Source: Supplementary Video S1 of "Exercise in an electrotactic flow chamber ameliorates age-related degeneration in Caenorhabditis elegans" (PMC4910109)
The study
The authors built a liquid-filled flow chamber in which a direct-current (DC) electric field is applied to the nematode Caenorhabditis elegans. They use it for daily 10 min sessions and test whether this treatment affects ageing-related measures in wild-type worms and in an Alzheimer's disease model strain.

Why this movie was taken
It demonstrates how the chamber is operated. Three adult worms are in separate parallel microchannels filled with diluted nematode growth medium (NGM) buffer; not all need be in view at once. The long dark horizontal lines are taken to be channel walls. Images are greyscale, with no fluorescent marker. At the start the negative pole is at the right end of the channels and the positive pole at the left; the polarity is then switched twice during the movie. The strain, exact switching times, field strength, frame interval and scale are not stated for this movie. Many frames in the file are duplicates.

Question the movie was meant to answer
How do the worms move and orient in the electric field, and what, if anything, do they do when its polarity is switched?

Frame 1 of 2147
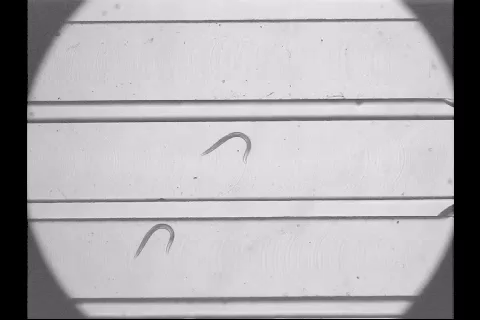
Two adult worms are caught mid-bend in separate liquid-filled channels, each body curved into a deep C, the posture expected of swimming *C. elegans*; the third worm is not in view. Swimming is driven by rows of body-wall muscle along the dorsal and ventral sides. Cholinergic motor neurons contract one side while GABAergic neurons relax the other, and alternating the sides throws the body from one C to its mirror image, usually about twice a second in watery buffer. The hydrostatic skeleton and elastic cuticle turn those contractions into bends and thrust.

In other studies, worms sense DC fields largely through head sensory neurons, but which ones matter depends on the field. ASJ, with ASH weakly, is needed when the field rotates [PMC6499529], whereas in a fixed uniform field ASJ is dispensable, ASH has a minor role and AWC is implicated [PMC4801214]. Within a range of field strengths worms steer toward the negative pole. Switching polarity tests whether heading follows the field or merely persists along the channel.

Each worm's blunter, paler-tipped end, probably the head with its pharynx, lies on the negative-pole side, while the finely tapered end, probably the tail, points toward the positive pole. That fits orientation toward the cathode, but a single frame cannot show travel, and the strong bend makes momentary head angle a poor guide to heading. The similar bends could be coincidental beat phase, so they are not evidence of a field-induced posture.

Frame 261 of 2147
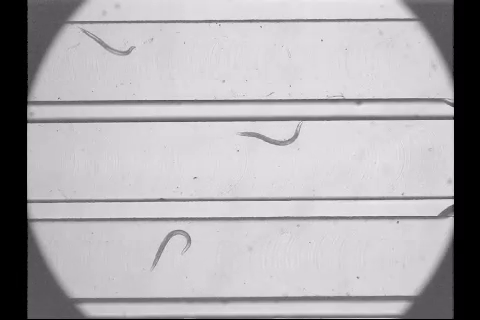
All three worms are now swimming forward toward the negative pole, as expected if they steer to the cathode. The third worm enters from the positive-pole side and advances about a body length. The middle worm gains about half a body length, while the lowest makes only about a quarter and often lies obliquely across its channel. The end I took for the head leads in both original worms, which strengthens that identification.

Bends start near the head and run tailward, deepest toward the front, while the tail half trails straighter. This fits forward swimming, in which B-type motor neurons pass bending waves tailward, probably with head neurons making the steering corrections. The middle worm completes a full bend cycle about every 30 frames and the lowest only about every 37, so slower strokes may contribute to its smaller gain; beats per second cannot be given without the frame interval.

Unequal progress and active bending argue against simple drift, although a contribution from fluid flow or electrical forces cannot be excluded. No worm turns back, so nothing here indicates a polarity switch; persistence along the channel remains a rival explanation until one occurs.

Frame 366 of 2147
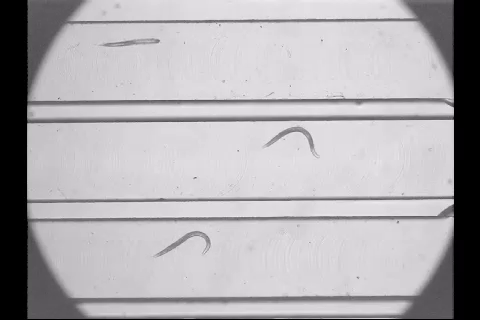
All three worms keep swimming forward toward the negative pole, so their heading has not changed and nothing suggests a polarity switch. The first and middle worms each gain about a third of a body length, while the lowest gains less, although its trunk now lies closer to the channel axis.

The lowest worm swings its front into a deep hook on one side, then the other, but never completes a turn. Bends to the two sides probably cancel, so the worm spends much of each stroke on swinging its head rather than on thrust. Weaker propagation of the wave into its straighter rear half is another possible reason.

The worm nearest the positive pole ends looking straight and foreshortened. It has probably rolled on its long axis, turning its dorsoventral bend toward the viewer, rather than becoming paralysed; a brief straight phase alone would not explain the shortening. Other studies show that swimming worms can roll this way.

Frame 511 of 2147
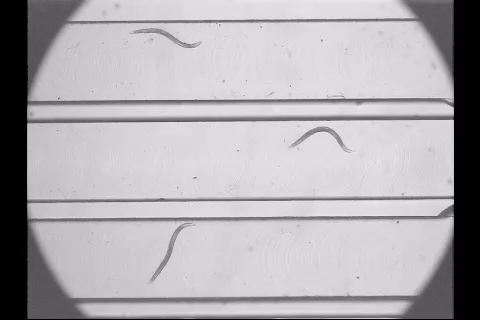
The first two worms keep swimming toward the negative pole, while the lowest loses ground, so there is still no sign of a polarity switch. The worm nearest the positive pole gains about half a body length and the middle one about a third. Both at times carry opposite bends in front and rear halves, consistent with waves passing tailward to generate thrust.

The lowest worm is neither inactive nor swimming in reverse. Its deep bends still start at the head and run tailward at the same regular pace as before, yet its body slips back by about a sixth of a body length and ends with its head near a side wall. Its trunk lies more steeply across the channel than in the previous interval, about 40 degrees from the axis against 20, so much of its thrust is probably aimed sideways; weaker field sensing, wall contact or local flow could also contribute. Its rear bends are shallower than its neighbours', but they were no deeper while it was advancing, so they do not by themselves explain the loss. If the channels share the field, a switch would not explain one worm failing alone.

The worm that looked straight soon makes full bends again and regains apparent length, which rules out lasting paralysis and fits a temporary roll.

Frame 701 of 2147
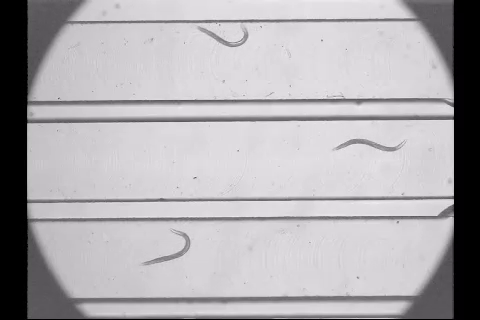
The upper and middle worms keep swimming forward toward the negative pole, gaining roughly three-quarters and two-thirds of a body length, so nothing yet suggests a polarity switch. The middle worm advances steadily and ends in a shallow S, its front and rear curving oppositely, as expected when bending waves pass tailward.

The upper worm briefly looks short and straight with a tightly curled head, then bends fully again. It has probably partly rolled once more, lifting some of its bend out of view, and it still progresses.

The lowest worm remains active but makes no net headway. Its head hooks to one side, then the other, and ends pointing back toward the positive pole, but its tail stays on that side too, so this is a swimming stroke rather than a completed turn. It stays stalled even when clear of the wall, while the upper worm advances close to one, which weakens wall contact as the cause. Poor conversion of bends into thrust, or weaker steering, remains likelier.

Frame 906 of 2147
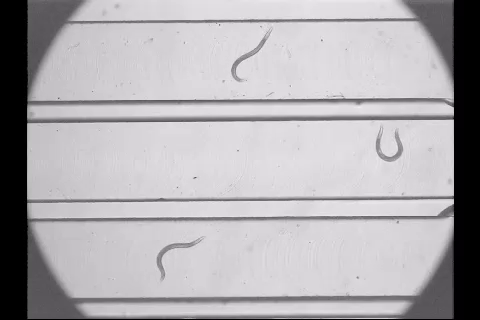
All three worms break off forward swimming within about one stroke of each other, near frame 800, the first sign that polarity has probably switched. Until then the upper and middle worms gain about 0.4 and 0.2 of a body length toward the original negative pole, with bends running tailward.

The middle worm coils so tightly that its front crosses its rear. When it opens, its pale-tipped end, probably the head, points toward the original positive pole. Two deep bends then start in its tail and run forward to the head, so it briefly backs up before settling into a U. The upper worm holds a head hook, then sends three deep bends from tail to head, one of them folding it into a hairpin, while its head still lies on the original negative-pole side. This is the pattern of backward swimming, which A-type motor neurons drive [PMC5780044], although it makes little headway. The lowest worm holds its head curled and then freezes in one bent posture beside its side wall for about 60 frames, longer than its usual full stroke.

In touch escapes worms likewise halt, reverse and then make a deep omega turn [PMC3614513], so the worms may be treating the new field direction as a reason to reorient. A shared onset in three separate channels strongly favours a common cue, although the switch itself is not visible and no worm has yet travelled the other way.

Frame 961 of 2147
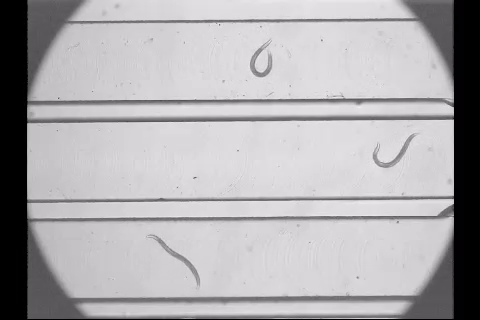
The worms' reorientation now extends to the lowest channel, which strengthens the case for a polarity switch, although no worm has yet travelled the other way. The lowest worm releases its frozen posture at about the start of this interval and sends two deep bends from tail to head, the second curling its tail half into a hairpin. It then opens through a C with its pale-tipped head on the original positive-pole side. A brief bout of backward waves, probably driven by A-type motor neurons, therefore precedes its turn.

The upper worm keeps bending from tail to head too, lying largely across its channel, and then folds into a loop without yet completing a turn. This order of reversal then deep bend resembles the escape sequence known from touch, in which long reversals usually end in an omega turn [PMC3614513].

The middle worm, which turned first, has already gone back to bends that start at the head and run tailward. It makes almost no headway, however, probably because its large head swings are not yet producing effective thrust. The three worms began their response together but finish their turns at different times, as expected if a shared cue is acted on at different phases of each worm's own stroke.

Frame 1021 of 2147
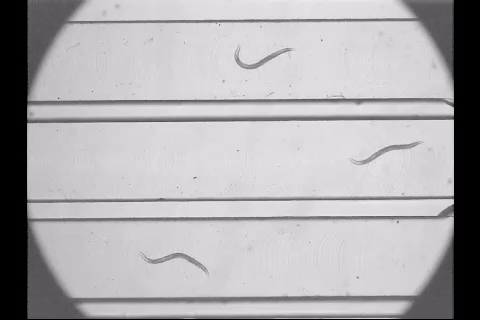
The upper worm has now completed its turn, so all three worms probably have their heads toward the original positive pole, the response expected if polarity has switched and each is seeking the new cathode. The upper worm's loop opens quickly and leaves the finely tapered tail on the opposite side. Its head then hooks to alternate sides without that orientation being lost. Three turns in the same direction, close together in separate channels, make independent spontaneous turns much less likely, although the switch itself is not visible.

None has clearly travelled the other way. The middle worm's head reaches farther mainly because its body straightens, while its tail barely moves. The lowest worm curls its front almost into a closed loop, then reopens facing the same way, so this is probably an exaggerated stroke or steering bend rather than another turn. Redirecting the head thus seems to precede effective thrust, though the shallow S-shaped bends ending the interval in the middle and lowest worms could mark a return to forward swimming.

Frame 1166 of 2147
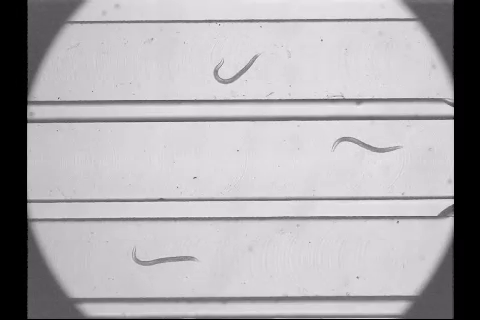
All three worms now swim forward toward the original positive pole, confirming their reorientation and making a polarity switch the best explanation, with each heading for the new cathode. The upper worm gains about a third of a body length, the middle worm somewhat more than a quarter and the lowest about a fifth, its first steady headway since it stalled.

The heads lead throughout while bends alternate, and shallow S postures recur with the tail half following more gently. Bends again start at the head and run tailward in all three, so the B-type motor neurons have probably taken over again and the turn has given way to ordinary forward swimming. The lowest worm's trunk now lies within about 11 degrees of the channel axis, much straighter than during its stall, so less of each stroke is probably lost to sideways swinging.

Reversing the field could also reverse any electrically driven flow, which might add to this travel. Flow alone, however, does not readily explain why the worms reversed their bending waves, turned and only then advanced. Persistence along the channel no longer accounts for their heading.

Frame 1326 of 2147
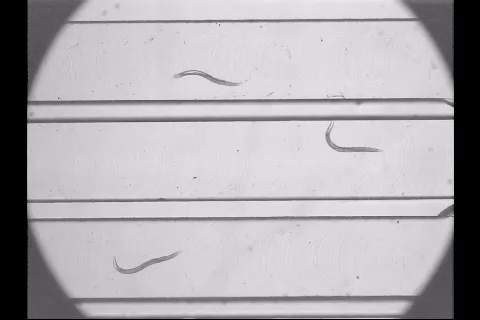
All three worms keep swimming head-first toward the original positive pole, so the new heading is sustained and nothing yet suggests the second polarity switch. The upper worm gains more than a third of a body length and the middle and lowest worms each a little over a fifth, so the lowest holds about the same pace as before. Its front still hooks to either side, but its trunk stays near the channel axis and its bends keep passing tailward. Late in the interval its bend cycle shortens from about 40 frames to about 32, close to the middle worm's, so its stroking itself is becoming faster. Its earlier stall was therefore temporary rather than a fixed defect.

The upper worm briefly looks about a quarter shorter, with its head curled into a dark knot, and then regains its full length. It has probably partly rolled again, turning some of its bend toward or away from the viewer; a simple crossover between opposite bends would not shorten it.

The middle worm repeatedly shows its head bent toward, and close to, the same side wall. Wall contact may be biasing its strokes, although sampling it at similar beat phases could give the same picture. Its tail still moves forward, so it is not stuck there.

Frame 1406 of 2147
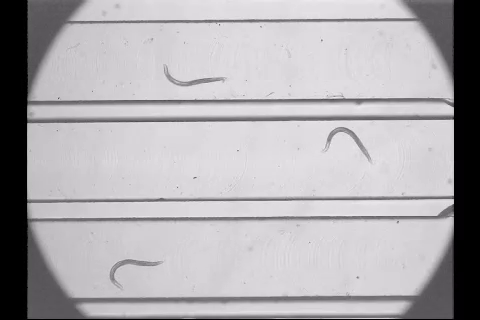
The upper and lowest worms keep swimming head-first toward the original positive pole, each gaining roughly a fifth of a body length, so nothing yet suggests the second polarity switch. The lowest worm alternates broad C-shaped bends with an S and advances between similar strokes; its recovered headway therefore persists, with B-type motor neurons probably still carrying the front bends tailward.

The middle worm keeps its orientation but has nearly stalled. It works close to one side wall, and midway its head meets the wall while its body slants across the channel. It then slides free and ends bending its head away from the wall. Because its head clearly bends to both sides, the one-sided bias I suggested earlier was probably due at least partly to sampling. The oblique trunk and wall contact probably waste thrust, although an unresolved steering adjustment could contribute. A stall in one worm alone, without a turn, is poor evidence that a shared field has reversed.

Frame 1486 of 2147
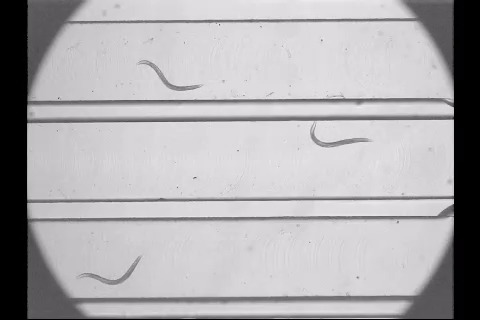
All three worms remain oriented toward the original positive pole, probably still tracking the new cathode, with no turn to suggest the second polarity switch. The upper and lowest worms swim forward by roughly a third and a quarter of a body length, slightly faster than over the last interval, and both repeatedly show S postures, consistent with B-type motor neurons passing each front bend tailward.

The middle worm creeps forward only about a tenth of a body length when similar strokes are compared, so it has not fully stalled. Its head hooks deeply to alternate sides and repeatedly reaches the nearby wall, while its tail half mostly trails without a strong opposing bend.

The lowest worm's trunk also slants across its channel yet it advances well, so I gave obliqueness too much weight in explaining the middle worm's poor headway. Wall contact and weak propagation of its front bends are likelier causes, though the images cannot separate them.

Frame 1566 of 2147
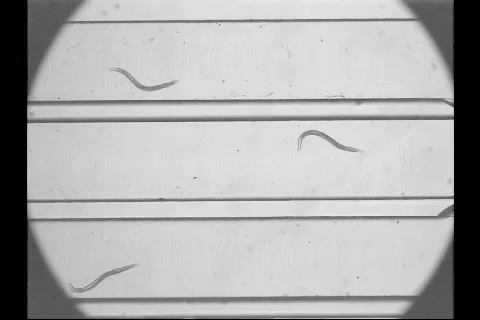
All three worms keep swimming head-first toward the original positive pole, probably still steering to the cathode, and no turn suggests the second polarity switch. The upper worm gains about a third of a body length and returns to nearly the same S posture farther along each time, as expected from a regular tailward wave. The lowest worm gains less than before, perhaps a sixth. It begins with deep hooks and a sharp, nearly V-shaped bend, but its strokes flatten into a shallow S, so its bending pattern is probably becoming more efficient again.

The middle worm gains only about a seventh. It briefly forms shallow S bends, its front and rear curving oppositely, then returns to deep head hooks, including some close to the wall. Its motor circuit can therefore carry bends into the tail half, so I overstated weak propagation as a lasting limitation. Intermittent coordination, wall contact or continuing head steering could each explain its slow travel.

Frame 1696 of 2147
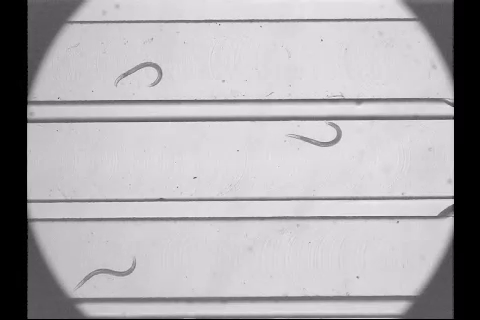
The worms have probably met the second polarity switch: all three break off forward swimming within about one stroke of each other, near frame 1620. Until then they still gain ground toward the original positive pole, the upper worm about a fifth of a body length and the others less, and the upper worm twice looks briefly short and curled at the head, probably rolling.

The upper worm then bends first at its tail, and deep bends begin to run from tail to head. The lowest worm holds a head bend for about 20 frames and then does the same. Both slip tail-first toward the original negative pole, by roughly a tenth and a sixth of a body length, so they are truly backing up, as A-type motor neurons would drive. Their pale heads still point toward the original positive pole.

The middle worm instead curls its head over into a closed loop that crosses its rear and holds it for about 40 frames. It reopens with its pale head still toward the original positive pole, so this coil did not turn it, and then it too sends bends from tail to head. Halting, coiling or backing up together in separate channels is what the first switch also evoked, and independent stalls explain it poorly.

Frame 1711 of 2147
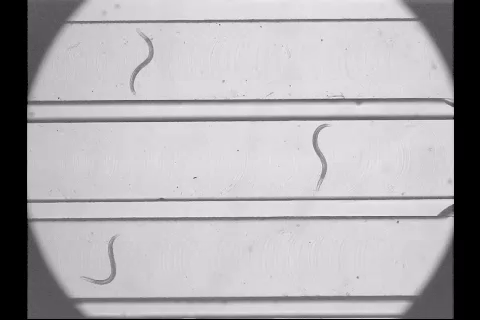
The worms are still running their bending waves backward, from tail to head, which strengthens the case for a second polarity switch. In the middle and lowest worms a deep bend that began in the tail half, nearer the original negative pole, moves toward the pale head while an opposite bend forms behind it. The head has not swapped sides during these strokes, so these are true backward waves, probably driven by A-type motor neurons. They should thrust the body tail-first toward the original negative pole, although the movement in this short interval is slight.

As the bend reaches the front of the middle worm, its pale head is swept toward the far wall, leaving the body across the channel. The upper worm curls almost into a closed loop and then opens into an S across its channel, with its paler end, probably the head, swept toward the opposite wall from where it lay. Deep backward bends are thus already swinging the heads away from the original positive pole, which could prepare a turn, but neither worm has yet pointed its head the other way.

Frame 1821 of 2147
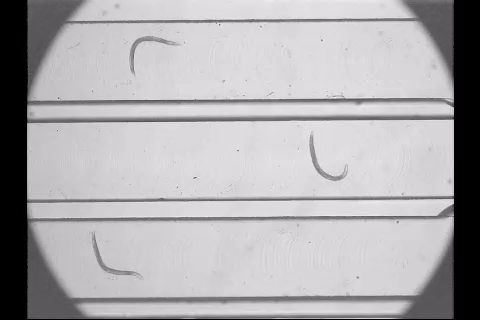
The worms now turn their heads back toward the original negative pole, as expected if the second polarity switch made that side the cathode again. The middle and lowest worms first carry on backing for about two more deep tail-to-head bends. Then, at almost the same moment, near frame 1755, each opens through a C and swings its pale head onto the original negative-pole side, where it hooks to alternate sides while the tapered tail stays behind. The deep bend that ends the backward waves thus becomes the turn, much as reversals lead into omega turns in touch escapes [PMC3614513].

The upper worm has stopped backing sooner. It holds a C almost motionless for about 30 frames, one full stroke, with its head already slightly toward the original negative pole, and then resumes bends that start at the head and run tailward.

None gains as much as a tenth of a body length along the channel, so head redirection again precedes effective thrust. Backward waves lasted about 110 frames in the lowest worm and about 80 in the middle one, several strokes rather than a single flick, with A-type motor neurons probably giving way to B-type as each head came round.

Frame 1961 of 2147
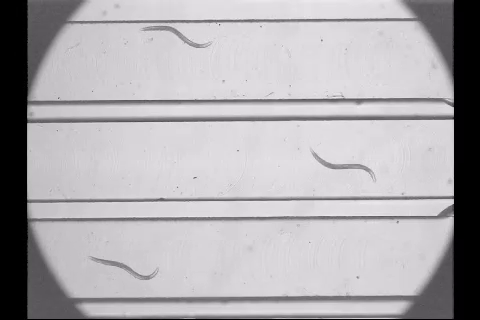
The worms are now turning their new orientation into forward swimming toward the original negative pole, which supports a second polarity switch with renewed steering to the cathode. The upper worm advances first and farthest, by somewhat more than two-fifths of a body length. Its leading end hooks deeply to alternate sides while the tapered end trails, so that end is the head.

The middle worm gains almost nothing at first, then moves forward steadily to about a quarter of a body length in all. The lowest also starts slowly, mostly swinging its head in place, and gains about a fifth, mainly in the second half. All three end in S postures, consistent with B-type motor neurons again carrying front bends tailward. The upper worm bends fastest, about one cycle every 28 frames, against 36 to 41 in the other two, which probably helps it to gain most.

Reorientation thus again precedes effective thrust, by different delays in each worm. Trunks that swing into line with the channel as the strokes settle probably explain the late gains. Reversed flow could contribute, but would not by itself turn the heads.

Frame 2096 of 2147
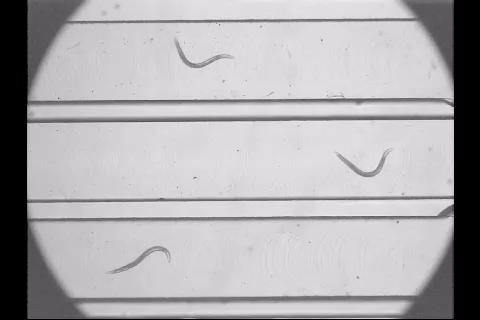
All three worms keep swimming head-first toward the original negative pole, so the second reorientation has become sustained travel, as expected if that end is again the cathode. The upper and middle worms each gain roughly a third of a body length and the lowest about a fifth, with heads leading and tapered tails trailing.

The middle worm advances steadily through alternating bends. The upper worm advances along its side wall, nearly halts midway while it swings its body steeply across the channel and away from that wall, and then moves on. The lowest worm gains steadily but somewhat faster early than late, even though its head keeps hooking deeply, so deep hooks do not by themselves prevent thrust when the trunk lies close to the channel axis, as it does now. B-type motor neurons are probably carrying each head bend into the trunk throughout.

Heading has now followed both inferred switches in all three channels. Each time the worms first halted, coiled or bent in reverse, then redirected the head, and only later gained steady forward ground. That favours active steering over persistence or passive drift, although the switches themselves are unseen and flow may still add to speed.

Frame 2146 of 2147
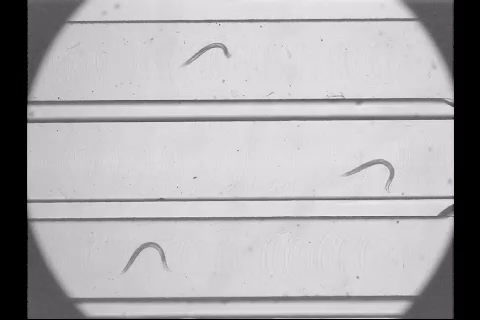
All three worms keep their heads toward the original negative pole to the end, still probably tracking it as the restored cathode. They advance only slightly in this short interval: the upper and middle worms gain about a tenth of a body length and the lowest a little over half as much.

The middle worm shows how that thrust arises. Its head bends to the opposite side while the previous bend remains farther back, and the new bend then deepens in the front half, as expected if B-type motor neurons keep passing the wave tailward. The lowest worm alternates deep hooks with shallow S bends at its slower pace. The upper worm ends about a fifth shorter, probably another partial roll.

Across the movie, each inferred switch made all three worms break off forward swimming together. They then coiled or sent bends from tail to head, brought the head round, and only later travelled forward toward the new cathode. Active field-guided steering explains this better than persistence or drift. The sensory neurons responsible cannot be identified here, and without a no-field control, flow may still contribute to speed.

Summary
Worms swim by alternately contracting dorsal and ventral body-wall muscle. For forward swimming, B-type motor neurons are known to pass bends tailward, while A-type motor neurons drive the tail-to-head bends of backward movement [PMC5780044]. In other studies, head sensory neurons detect DC fields and worms head for the negative pole. No neuron is visible here, and times are frame numbers because the frame interval is unknown.

From frame 1 to about 800, the worms swam head-first toward the original negative pole, although the lowest stalled, and slipped back slightly, from about frame 366. Near frame 800 all three broke off forward swimming within about one stroke. The middle worm coiled, the upper worm bent from tail to head, and the lowest froze for about 60 frames and then bent from tail to head. Heads pointed the other way from about frame 850 in the middle worm, 957 in the lowest and 973 in the upper. By frame 1166 all were travelling toward the original positive pole, and they continued, the middle one slowly, until about frame 1620. There all three broke off together again, and tail-to-head bends carried the upper and lowest worms a short way tail-first toward the original negative pole. The middle and lowest heads came round near frame 1755, and forward travel resumed between frames 1821 and 1961, persisting to the end.

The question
The movie answers this well for behaviour, but not for mechanism. The worms swim head-first toward the stated negative pole until about frame 800. All three then reverse heading twice, and each time the change begins nearly together in separate channels, near frames 800 and 1620. Two shared onsets match the two stated switches and are best explained by active steering to the cathode. The worms do not simply carry on or glide round: they halt, coil or bend in reverse, turn the head, and only later swim forward. Turning before travelling argues against passive drift. However, the switches are not visible, so true latency cannot be measured. Three worms and no field-off or flow control leave a flow contribution to speed, or flow-guided orientation, possible.

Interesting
1. Both switches evoke tail-to-head bends before steady forward swimming in the new direction, in all three worms. This resembles the touch escape, in which a long reversal leads into an omega turn [PMC3614513], and suggests that a sudden field reversal recruits a general escape program. I am confident of the bending directions, less so of the shared circuit. Time-stamped switching with A-type motor neurons or AVA silenced would test it.

2. The worms start together but finish turning at different times, and the form varies: the middle worm coils at both switches, but only the first coil swings its head round, while the upper and lowest worms at times hold one posture for a stroke or more. Phase within the stroke at the moment of switching might decide between coil, pause and immediate backing. Confidence is low with three worms; repeated phase-timed switches would test this.

3. The lowest worm lost ground while its bends still ran tailward at a regular pace, then recovered after turning, when its trunk lay nearly along the channel. This suggests temporary misdirected thrust rather than a fixed defect. The stall is clear, its cause uncertain, since obliqueness and progress did not always go together. Its bend cycle also shortened from about 40 to 30 frames while it swam toward the original positive pole and lengthened again after the second turn. Tracking many worms with the field on, off and reversed, with flow measured by tracer beads, could separate steering, stroke rate and flow.

